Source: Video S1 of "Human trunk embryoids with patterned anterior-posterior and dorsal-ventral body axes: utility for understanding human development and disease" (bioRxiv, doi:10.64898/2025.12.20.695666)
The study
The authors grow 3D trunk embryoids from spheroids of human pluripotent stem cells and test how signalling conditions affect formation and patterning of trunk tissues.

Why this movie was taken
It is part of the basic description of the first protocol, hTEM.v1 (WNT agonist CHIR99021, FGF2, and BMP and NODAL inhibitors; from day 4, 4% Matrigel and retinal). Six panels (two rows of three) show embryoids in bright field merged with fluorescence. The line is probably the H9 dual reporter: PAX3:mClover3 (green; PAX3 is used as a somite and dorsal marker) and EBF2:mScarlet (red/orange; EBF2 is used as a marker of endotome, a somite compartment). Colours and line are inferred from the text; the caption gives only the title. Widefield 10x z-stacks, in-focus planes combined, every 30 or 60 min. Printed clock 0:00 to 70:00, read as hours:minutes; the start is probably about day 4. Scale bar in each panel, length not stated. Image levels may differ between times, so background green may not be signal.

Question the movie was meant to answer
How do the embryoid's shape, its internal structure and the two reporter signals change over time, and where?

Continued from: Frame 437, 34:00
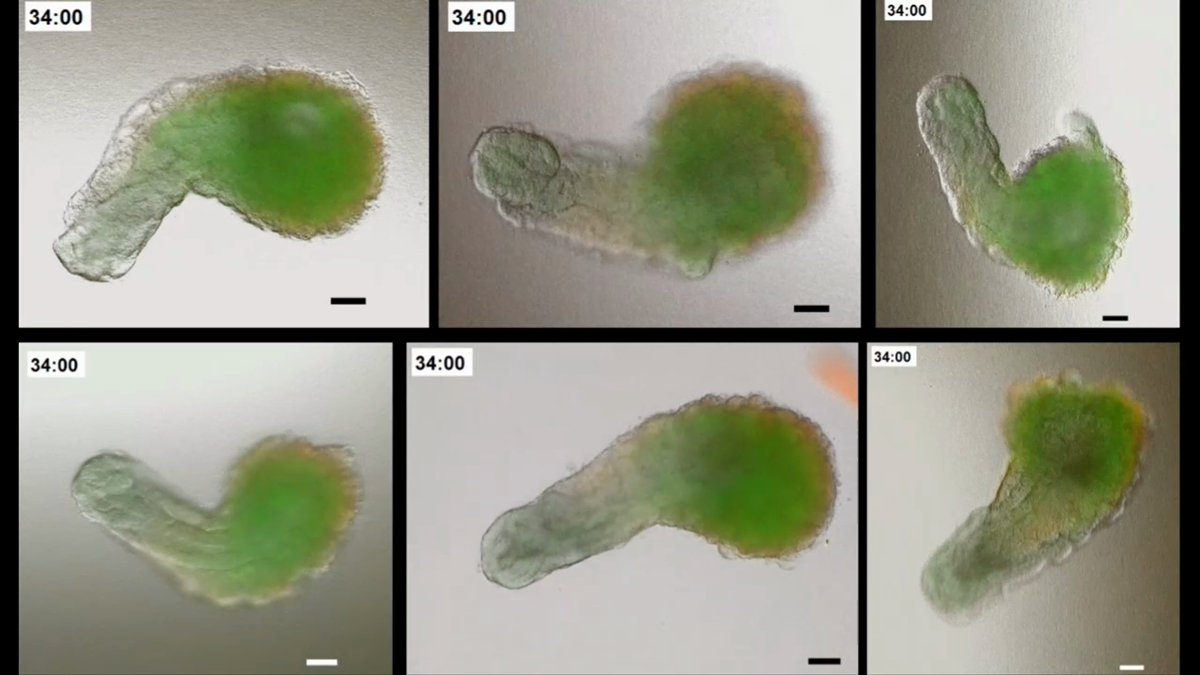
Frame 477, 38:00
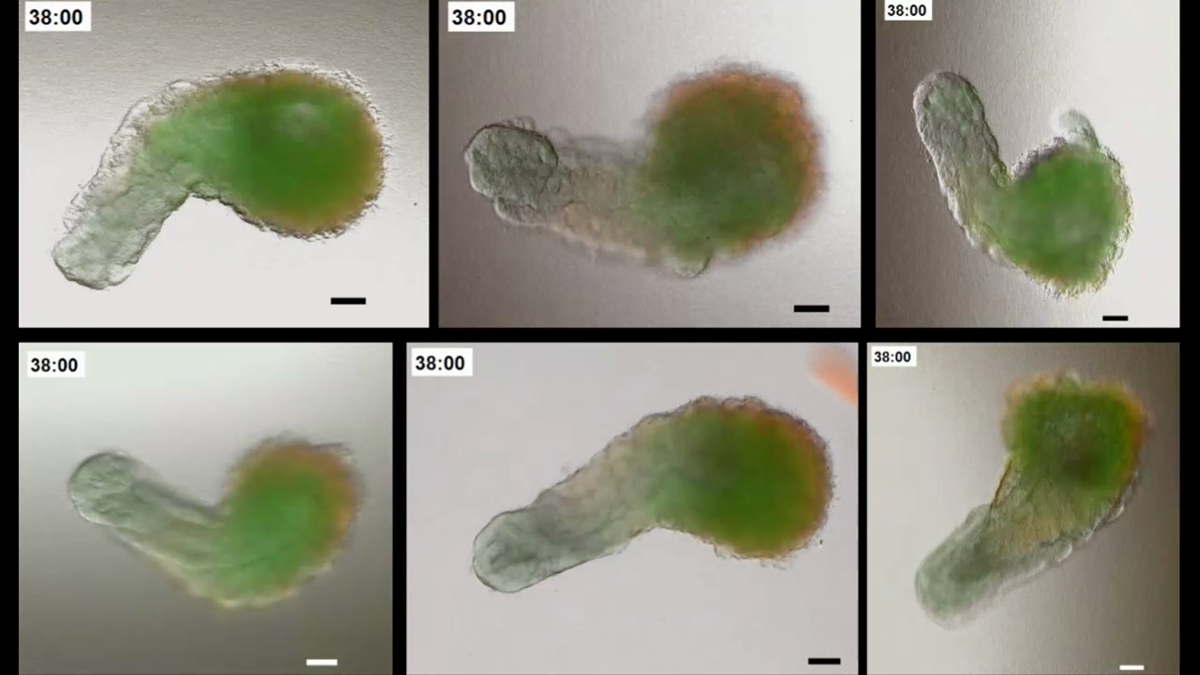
The embryoids turn EBF2 on more strongly in the outer layer of the bulky end. EBF2 reporter brightens and thickens into a mottled band in the upper middle embryoid, and strengthens more modestly in the lower middle and lower left ones, while every tip stays free of it. It rises even as PAX3 reporter dulls, so a general brightening cannot explain it. Cells at the surface of the oldest tissue are probably maturing first, perhaps because they meet matrix and retinal most directly. The lower right stalk keeps its separate EBF2 patch, and a tinge lines the underside of the upper middle neck, so younger flank tissue is starting to follow.

PAX3 reporter dims at 38:00 in all six embryoids at once, including tissue without EBF2. This is an imaging shift, so it gives no evidence for a switch from PAX3 to EBF2.

Most stalks still lengthen slightly, clearest in the lower right embryoid. Its flank bulges keep their places, which fits stable lobes, though they remain at the surface.

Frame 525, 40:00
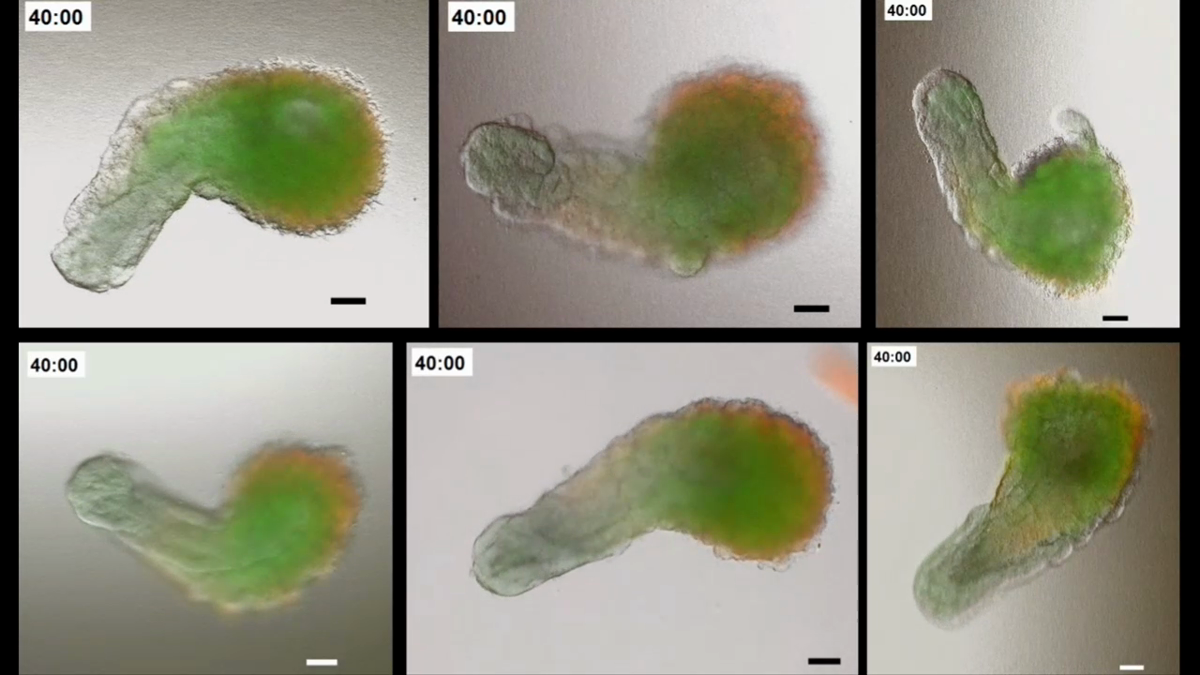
The embryoids continue to switch EBF2 on in the outer layer of the bulky end. EBF2 reporter brightens in all six rims, least in the upper right, and exceeds its level before the shared dimming at 38:00, so the gain is not just recovered brightness. It also shows in patches along the flanks: at the base of the lower right stalk, under the upper middle neck and along the scalloped lower margin of the lower left embryoid. The oldest outer tissue therefore leads, with some flank tissue following, and the tips stay free of signal. In the upper middle cap it resolves into small bright patches, suggesting that cells turn EBF2 on unevenly rather than as a uniform sheet.

PAX3 reporter persists beneath the rim and recovers in all six embryoids, which gives no support to general PAX3 loss. EBF2-positive cells could still be lowering PAX3 locally, but overlapping depth hides this.

A round bud on the upper middle bulky end stands out more, probably a local outgrowth. The stalks barely lengthen in these two hours. No embryoid shows repeated borders crossing the tissue that would mark somites.

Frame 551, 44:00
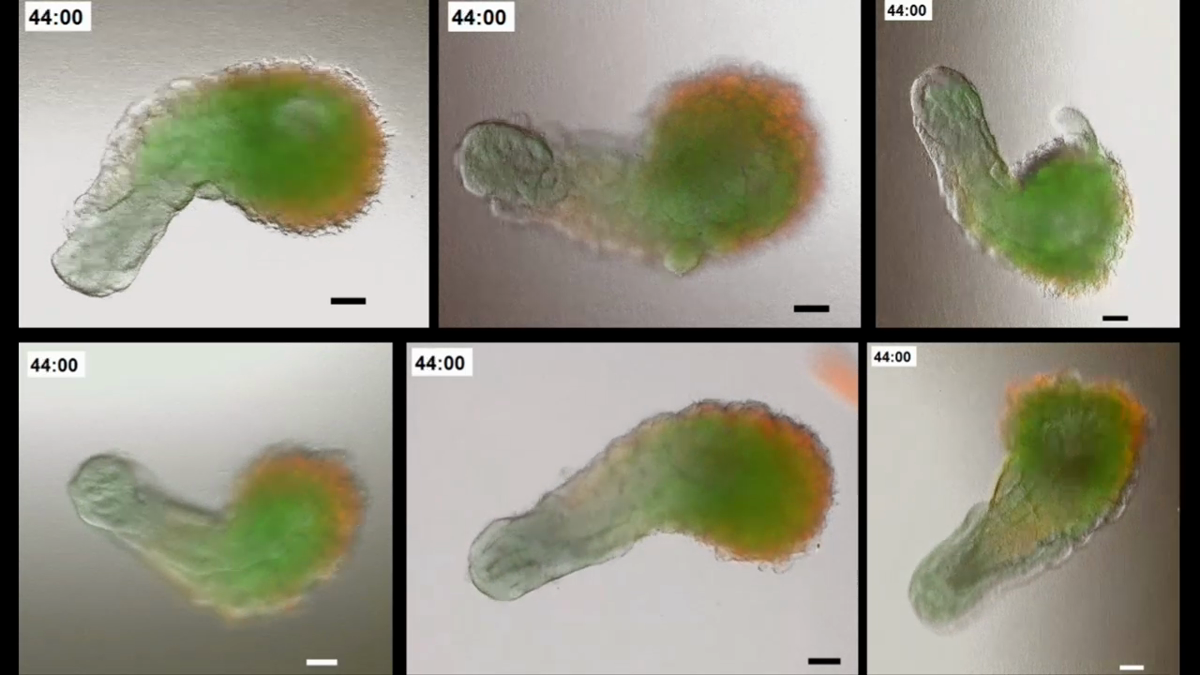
The embryoids keep strengthening EBF2 expression in the outer layer of the bulky end. EBF2 reporter in the upper left rim becomes more continuous by 42:00 and brightens further at 44:00, with similar gains in the upper middle embryoid and smaller ones in the lower row. It also rises along the scalloped lower flank of the lower left embryoid. The upper right embryoid still shows little, so embryoids reach this state at different times even though the place is shared.

PAX3 reporter dips and partly recovers in the upper left bulky end, so that fluctuation is probably not a loss of expression. At the base of the same stalk, however, it ends slightly brighter than before. Cells there may be starting to mature, so the PAX3 domain could be creeping toward the tip, which stays dim.

The tips advance only slightly, and the upper left stalk slims as it lengthens a little. Scalloped margins in the upper left and lower middle embryoids remain at the surface, so they do not establish somites.

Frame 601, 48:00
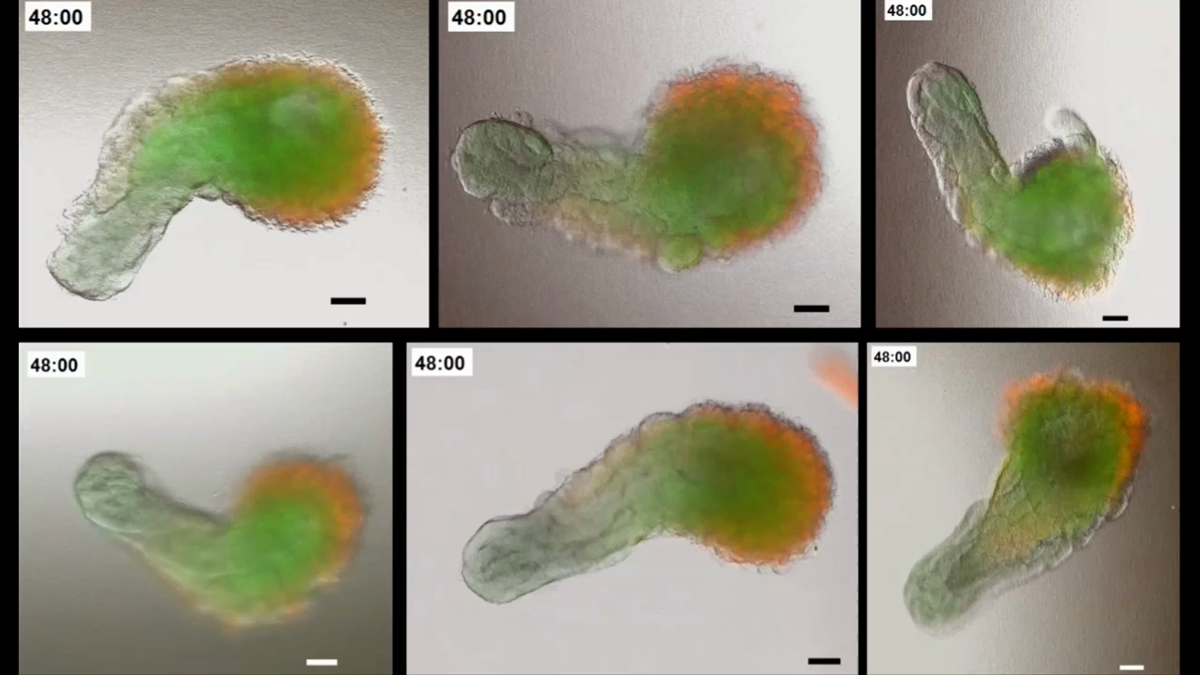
The embryoids keep building EBF2 expression while their flanks divide into more distinct lobes. In the lower middle embryoid, clefts now separate a row of rounded lobes along one flank from the bulky end onto the stalk, with a faint EBF2 tinge inside them. This is the first good candidate for segmentation, since the lobes follow the long axis, but sharper focus helps reveal them and surface folding remains possible.

EBF2 reporter brightens in every outer bulky end, mostly by 46:00, as cell-sized patches in the upper middle rim. The upper right embryoid has only a weak, broken rim and remains the laggard. The EBF2 band is no longer razor-thin, so more cells are probably joining it from just beneath the surface, though depth overlap could also broaden it.

PAX3 reporter holds in the bulky ends and still fades out along the stalk, which argues against wholesale replacement of PAX3 by EBF2.

Most tips advance slightly, but the lower left one shifts back toward its body, probably by bending or rotation. The upper middle neck shows clearer internal outlines and flank lobes, partly from sharper focus.

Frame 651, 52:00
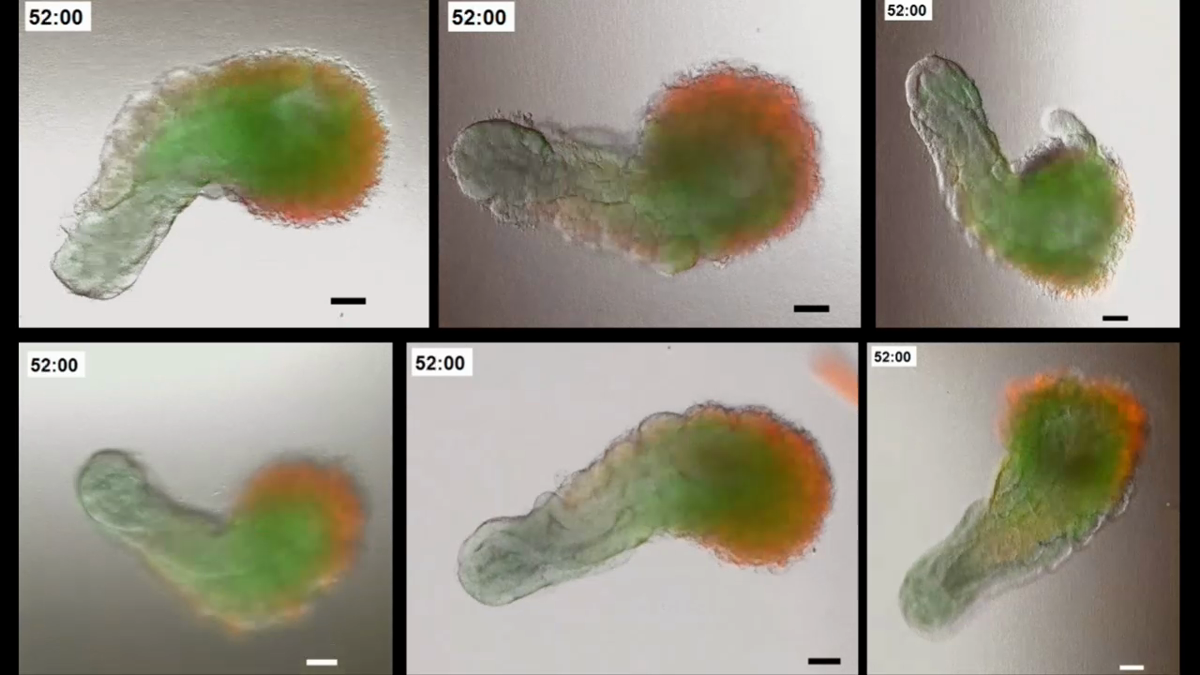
The embryoids keep a regularly lobed flank while the growing end extends. In the lower middle embryoid, the row of rounded lobes holds its order and spacing from the bulky end onto the stalk, with a faint EBF2 tinge within some of them. They could be somite-like blocks forming in mesoderm beside an axial core, but surface folding remains possible because no borders clearly cross the tissue.

PAX3 and EBF2 reporters both read lower at 52:00 in all six embryoids, so imaging level falls and neither fate changes across the tissue. Beneath the upper left bulky end, though, PAX3 reporter falls by more than the shared amount, and the margin there turns redder because green is lost while EBF2 nearly holds. Local replacement is possible, but a small shift of the tissue could also do this.

The upper right, lower middle and lower right tips advance slightly, while the upper left one does not, so extension is slow and uneven.

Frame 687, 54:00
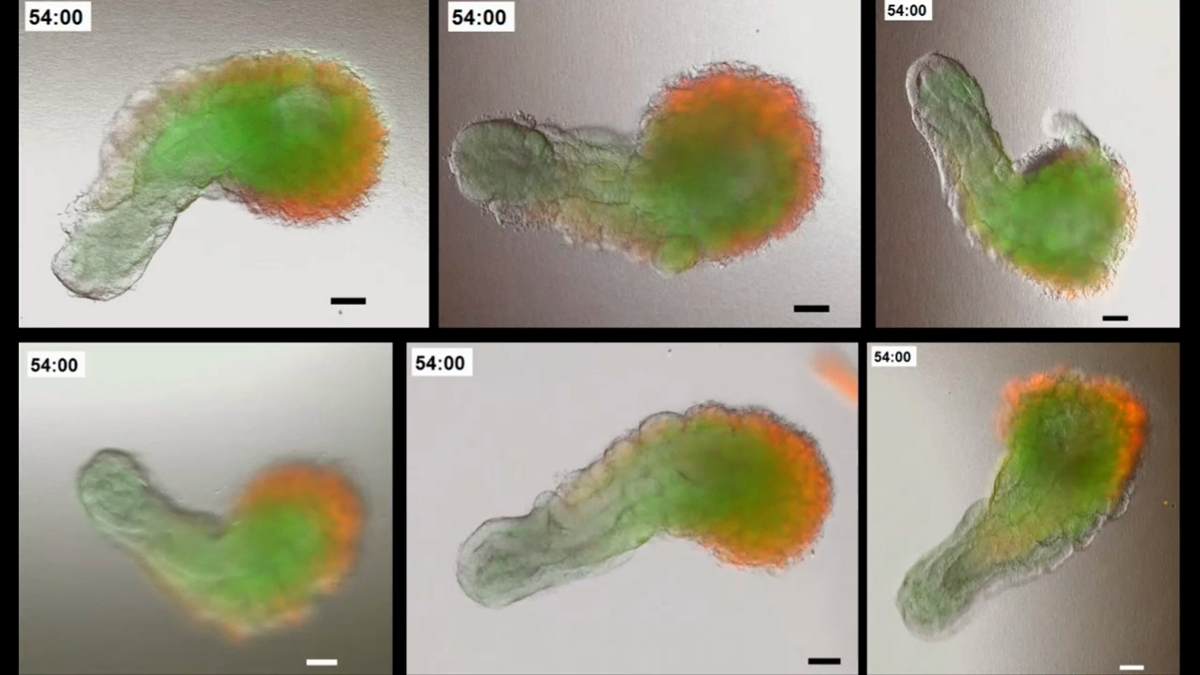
The embryoids keep EBF2 and PAX3 expression side by side in the bulky end. Both reporters recover together in all six embryoids, so the dulling at 52:00 was a level shift rather than loss. The upper left underside is the exception: EBF2 reporter rises there while PAX3 reporter stays low, so cells at that margin may be losing PAX3. The pattern elsewhere keeps strong EBF2 in the outer tissue, with weaker flank patches.

PAX3 reporter also reaches further along the lower middle and lower right stalks, so younger tissue may be starting to express it, though the shared recovery adds to this.

The row of lobes along the lower middle flank persists, and rounded lobes are clearer on the upper left flank. In the lower left bulky end, the PAX3-positive tissue looks divided into rounded units. Stable, repeated lobes fit somite-like blocks better than passing surface bulges, though no borders cross the tissue. The round PAX3-positive bud where the upper middle stalk meets its body holds its shape.

Both right-hand and the lower middle tips advance by small steps, so slow extension continues there; the upper left one does not move.

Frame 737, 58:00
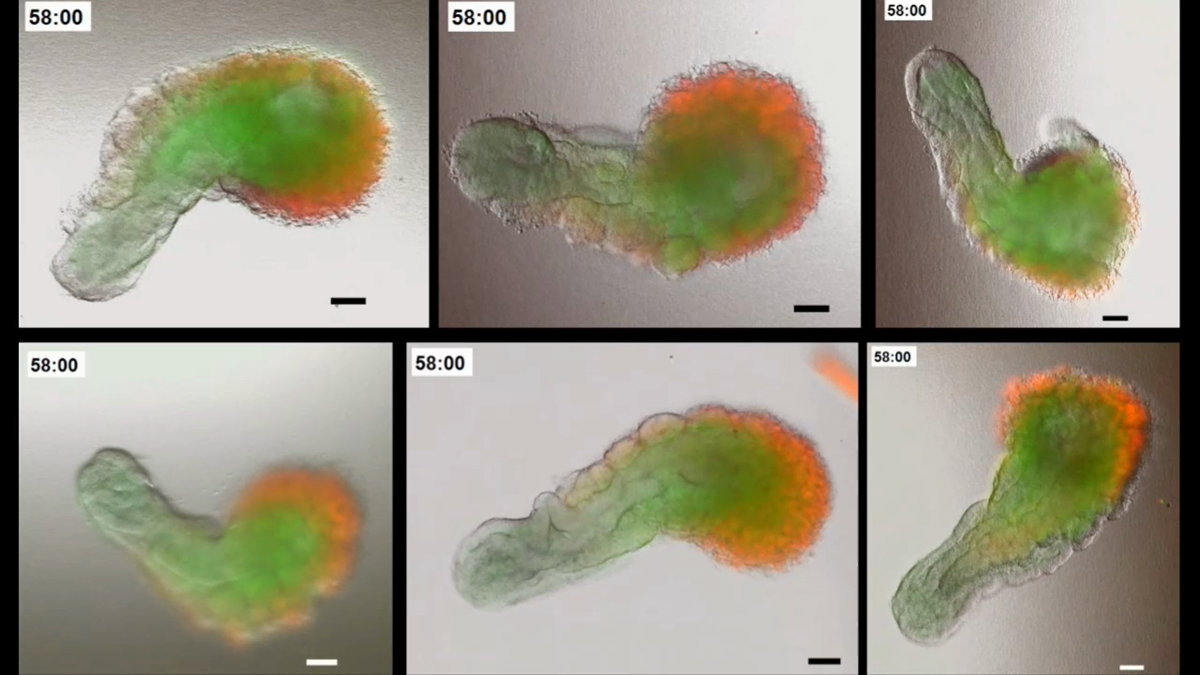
The embryoids are organising their flanks into repeated lobes. In the lower middle embryoid, the clefts between lobes deepen and curved outlines sharpen just inside them. Because the row has held its place and spacing since 48:00, somite-like blocks are now a stronger reading than surface folding. The faint EBF2 tinge within these lobes and in those below the upper middle neck continues the flank signal seen earlier. In zebrafish, endotome arises within somites, so this would fit, but the signal is weak and clear borders across the tissue are still missing. The lower left bulky end shows rounded PAX3-positive units more clearly, and the lower right stalk base shows a patchwork of rounded outlines, so block-like tissue is not confined to one embryoid.

PAX3 reporter fades on the concave side of the upper left bend but does not retreat along the mid-stalk, so a domain creeping toward the tip remains possible. On the underside of the same embryoid it keeps falling as the EBF2 margin reddens.

The lower right tip advances by about a quarter of a scale-bar length, with smaller steps in the upper left and upper right, so extension goes on unevenly.

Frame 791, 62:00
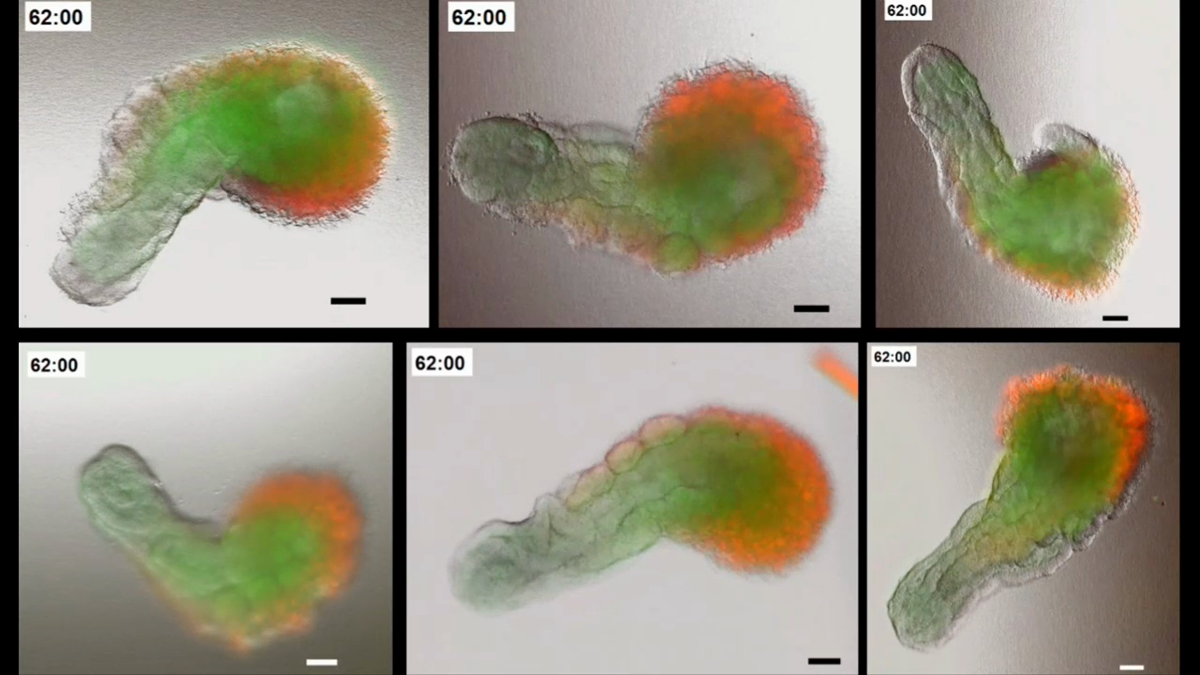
The embryoids appear to be rounding up their flank tissue into separate, block-like units. In the lower middle embryoid, the lobes nearest the bulky end now have nearly closed, rounded outlines, with EBF2 reporter as a warm outer edge. Lobes nearer the tip remain more open and paler. Such a gradient fits somite-like blocks that mature from the older end, as somites do in embryos. Sharper focus on these lobes may help, since the tip and cap of the same embryoid blur. The PAX3-positive units in the lower left bulky end and the rounded outlines at the lower right stalk base persist too.

The EBF2 cap and PAX3 domain keep their places with both identities side by side. Both reporters read slightly lower than at 60:00 in all six embryoids, so imaging level hides whether expression has levelled off. At the upper left underside, PAX3 reporter still falls while EBF2 stays strong.

The upper and lower right tips each gain about a quarter of a scale-bar length and stay free of EBF2 signal, so extension there has kept its pace apart from the maturing tissue; the upper left one advances less.

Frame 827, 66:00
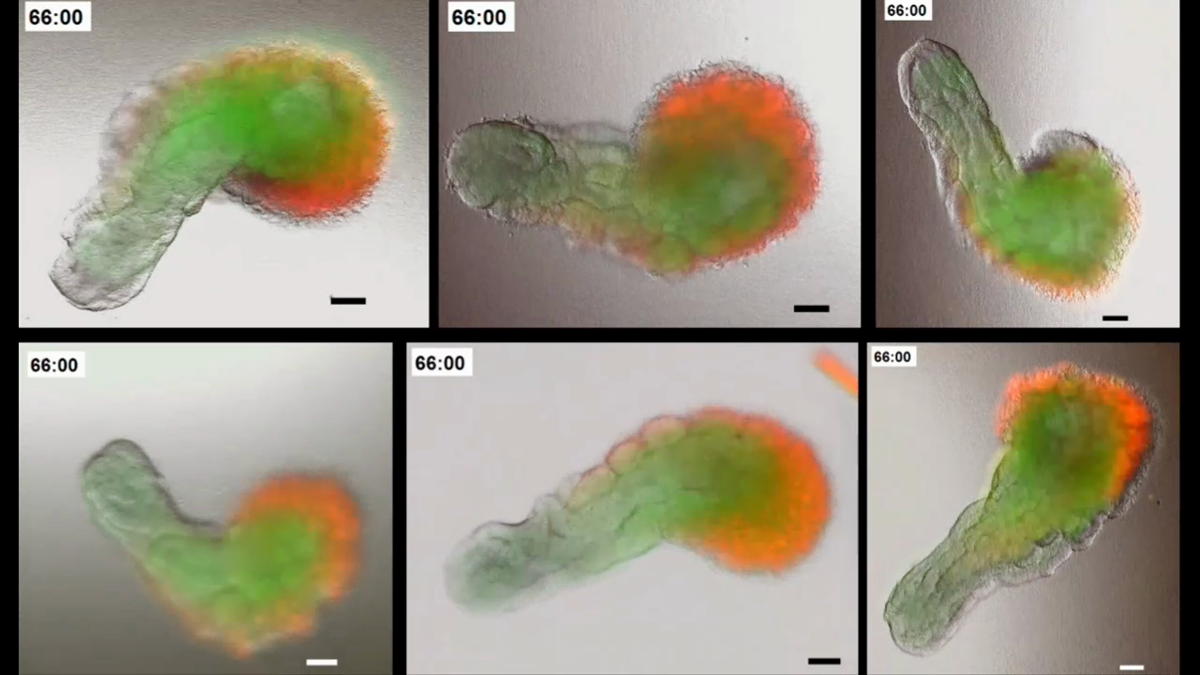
The embryoids continue to mature and extend in separate places. Both right-hand tips gain about a quarter of a scale-bar length each and remain free of EBF2 signal, while the upper middle and lower left tips mostly shift or bend. Growth therefore still seems confined to the less mature stalk, although no marker here shows whether progenitors persist in it.

Both reporters brighten in all six embryoids as imaging level recovers. Compared with 60:00, however, EBF2 in the caps is about a tenth higher while PAX3 is nearly unchanged, so EBF2 is probably still accumulating slowly.

In the lower middle embryoid, the flank lobes keep their order, spacing and nearly closed outlines, which supports stable somite-like blocks. The EBF2 tinge persists at their outer edges, strongest nearest the bulky end. The rounded PAX3-positive units in the lower left bulky end sharpen.

The pale outgrowth on the upper right bulky end, which carries little reporter signal, bends over and flattens onto the body surface, perhaps a loose epithelial flap settling back. The PAX3-positive bud on the upper middle embryoid keeps its place, with a softer outline.

